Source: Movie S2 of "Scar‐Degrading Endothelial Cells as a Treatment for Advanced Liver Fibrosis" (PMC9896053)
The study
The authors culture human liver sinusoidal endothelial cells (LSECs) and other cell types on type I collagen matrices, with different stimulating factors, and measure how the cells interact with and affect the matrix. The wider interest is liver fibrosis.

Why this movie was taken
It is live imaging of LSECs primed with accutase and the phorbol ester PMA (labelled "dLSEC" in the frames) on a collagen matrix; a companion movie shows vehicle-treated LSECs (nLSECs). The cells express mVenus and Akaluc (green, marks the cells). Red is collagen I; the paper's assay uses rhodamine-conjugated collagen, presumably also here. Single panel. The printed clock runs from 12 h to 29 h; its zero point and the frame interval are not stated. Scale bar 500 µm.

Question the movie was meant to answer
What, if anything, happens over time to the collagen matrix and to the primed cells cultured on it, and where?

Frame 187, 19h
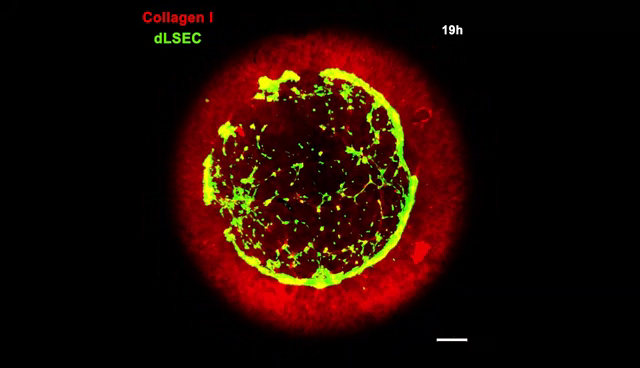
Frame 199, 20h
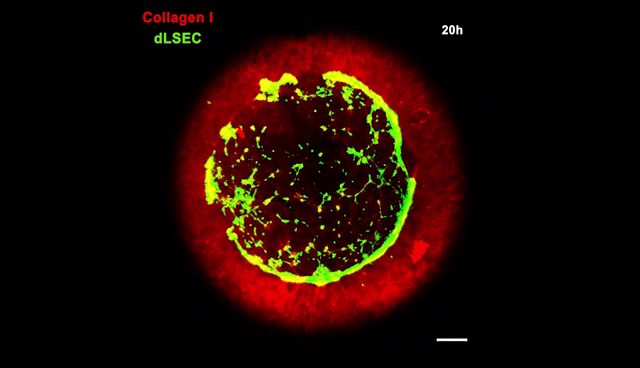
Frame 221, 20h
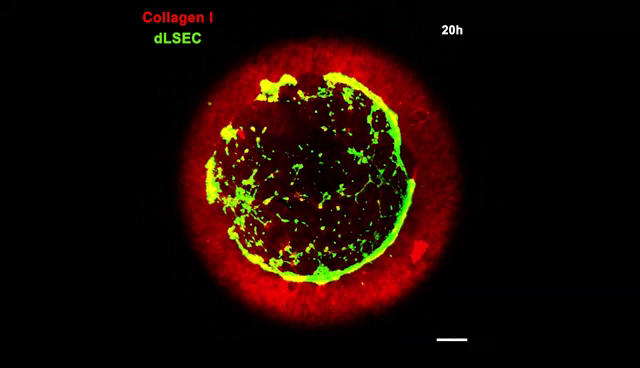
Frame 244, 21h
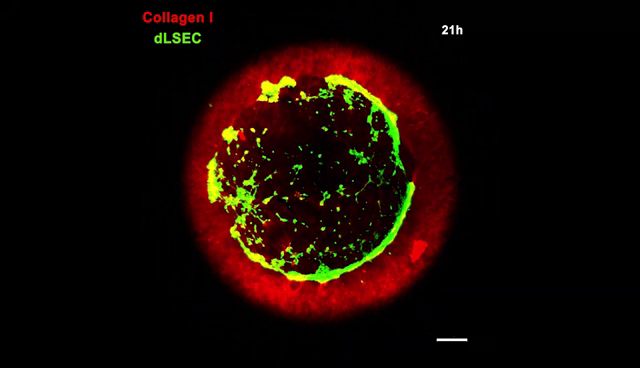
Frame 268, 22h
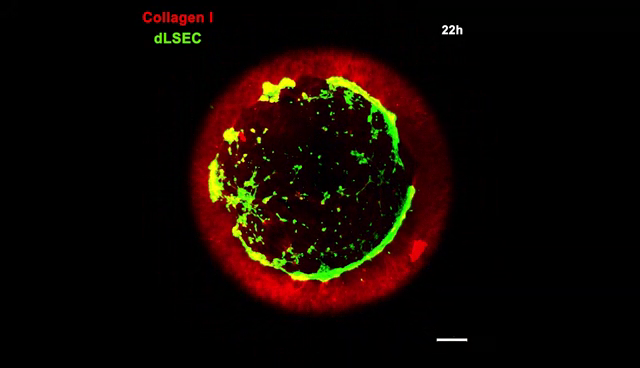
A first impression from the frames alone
Nearly all collagen signal is lost in two spatial stages, starting after most of the inward contraction. Seen: inside the rim collagen falls mainly at 19-24 h. The matrix outside stays bright until about 24 h, then drops to background by 27-28 h. Notes: the vehicle-treated companion keeps about 95% of its signal, so ordinary bleaching is unlikely. Inference: the primed cells first pull on the matrix, then it is removed where they sit, and cutting activity or a weakened gel later spreads outward. This order could reflect protease build-up or activation by about 18-19 h rather than constant digestion from plating. Sinking of the gel remains an alternative.

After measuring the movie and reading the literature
Collagen vanishes under cells first, outer ring last
In the one well filmed, primed liver endothelial cells lost the collagen signal inside their own ring from about 16 h, while the collagen outside kept nearly all of its signal until about 18.5 h and then also disappeared.

One well was filmed, and no test of cause was run in it: no height stacks, timed medium samples or protease block. What follows is order and timing.

The collagen signal does disappear. Red falls 97% between 12 and 29 h, against 6% in the single control, whose gel edge does not move. Real digestion is likely: in separate wells the paper measured released rhodamine, blocked it with GM6001, and showed conditioned medium suffices; a Ponceau-stained gel is cleared at 48 h.

The first reader was right that the region inside the moving cell rim empties before the region outside. This holds in 18 of 18 sectors, with a median lag near 3.8 h, and under different display scalings.

The timing was wrong. Inside, sustained loss starts near 16 h; about 48% is gone by 18.7 h. The 12-15 h drop is less secure, since rim cells come into view then; counted from 12 h, inside leads at the 20% loss point in only 12 of 18 sectors. Outside, signal is flat at 15-18.5 h in 18 of 18 sectors, then falls, with about a third of its 14.8 h level left at 24 h. Contraction is not over when loss begins: by 18.7 h the gel edge had made 37% of its inward move, and outer texture moves inward until about 26 h. At fixed positions the outermost rings empty first, because the edge retracts, and the last collagen is a ring just outside the cells.

The best account is digestion with pulling, the thin centre running out first. Thickness is inferred from brightness. I had thought inflow of contracting gel kept the outside level; the area shrinks only 6% then, so this is weak. A true delay in the outer gel therefore stays open, but a thick edge imaged to limited depth would look the same. Also against simple local digestion, cell coverage does not predict inner loss, and outer gel is dimmest beside the break in the rim, which hints at mechanical failure.

The source paper reports total degradation, and its Fig 3D shows a dark centre at 24 h and darkness at 30 h, cropped inside the retracting edge. Figs 2-5 and all supplementary legends give no regional time course. Matrix proteolysis with endothelial network collapse is known. What is left is the timing by region, in one well. Confocal stacks and medium samples at 14-28 h, with MMPs or contraction blocked, would decide.

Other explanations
1. Delayed protease action on the outer gel (slow spread, build-up or activation), about 20%. For: the outer signal is flat for about 3 h in 18 of 18 sectors, then falls. Against: the inside is being lost throughout; a thick gel imaged to a limited depth could look flat while its top is eaten. Not excluded for the outer gel; not needed for the inside.

2. Sinking or defocus with collagen retained: about 7% for the main loss, likelier for 12-15 h. For: rim cells appear suddenly at 13-15 h; the 12 h edge is blurred (80-20% width 20 px, against 2-3 px at 28.8 h). Against: near-zero final signal, Ponceau loss, rhodamine release in sister assays. Lens perspective in a 2x2 stitch would centre on each tile, not on the well.

3. Mechanical failure and drifting fragments: about 6% as main cause, possible contributor. For: outer gel is dimmest in the 3 right-hand sectors nearest the rim break (37-56 units at 24.1 h, against 99-187 in the other 15). Outer red correlates with rim green (rho 0.70, 18 neighbouring sectors, not independent), the opposite of simple contact digestion.

4. Only local digestion under each cell: under 2%. Coverage does not predict retention (rho 0.02-0.12, p>0.48, 36 areas).

5. Bleaching or lamp drift: under 1%, on the flat control.

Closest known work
Nearest: PMC9896053 (source; opened). Same well, total loss, MMP dependence. Left as new: timing by region and the lag, in one well.

- PMC11560913 (opened): cites Saunders et al. 2005, that soluble MMP-1 and MMP-10 induce endothelial tube regression by proteolysis of surrounding matrix. Closest known kind of event. Differs: tubes inside gels, not LSECs on top. The 2005 paper itself was not opened.
- PMC2391116 (opened): MMP-1, not MMP-9, cut intact collagen I lattices; endothelial cells then reorganised. Differs: added enzyme, no order of loss. It questions an MMP9-only cause.
- PMC6702460 (selected passages): fibroblast collagen-gel contraction assay; passages read report no dissolution.
- PMC10265036 (opened): comment on the source; nothing on spatial order.
- PMC6333344 (abstract only): PMA raises MMP-2 and MMP-9 in endothelial progenitors.

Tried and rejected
- Bleaching or drift: flat control.
- Display gamma or region border: order holds.
- My own first idea that inflow of contracting gel makes the outer plateau: weakened, since area shrinks only 6%.
- Green coverage predicting inner loss: no correlation.
- Denser rim meaning faster outer loss: opposite sign.
- Fixed rings as a test of the order: confounded by edge retraction.
- Disc segmentation at threshold 15 failed after frame 360; half-maximum edge used.
- The sharp faint final disc (r about 112 px): unresolved; residual gel, well base or freed dye.

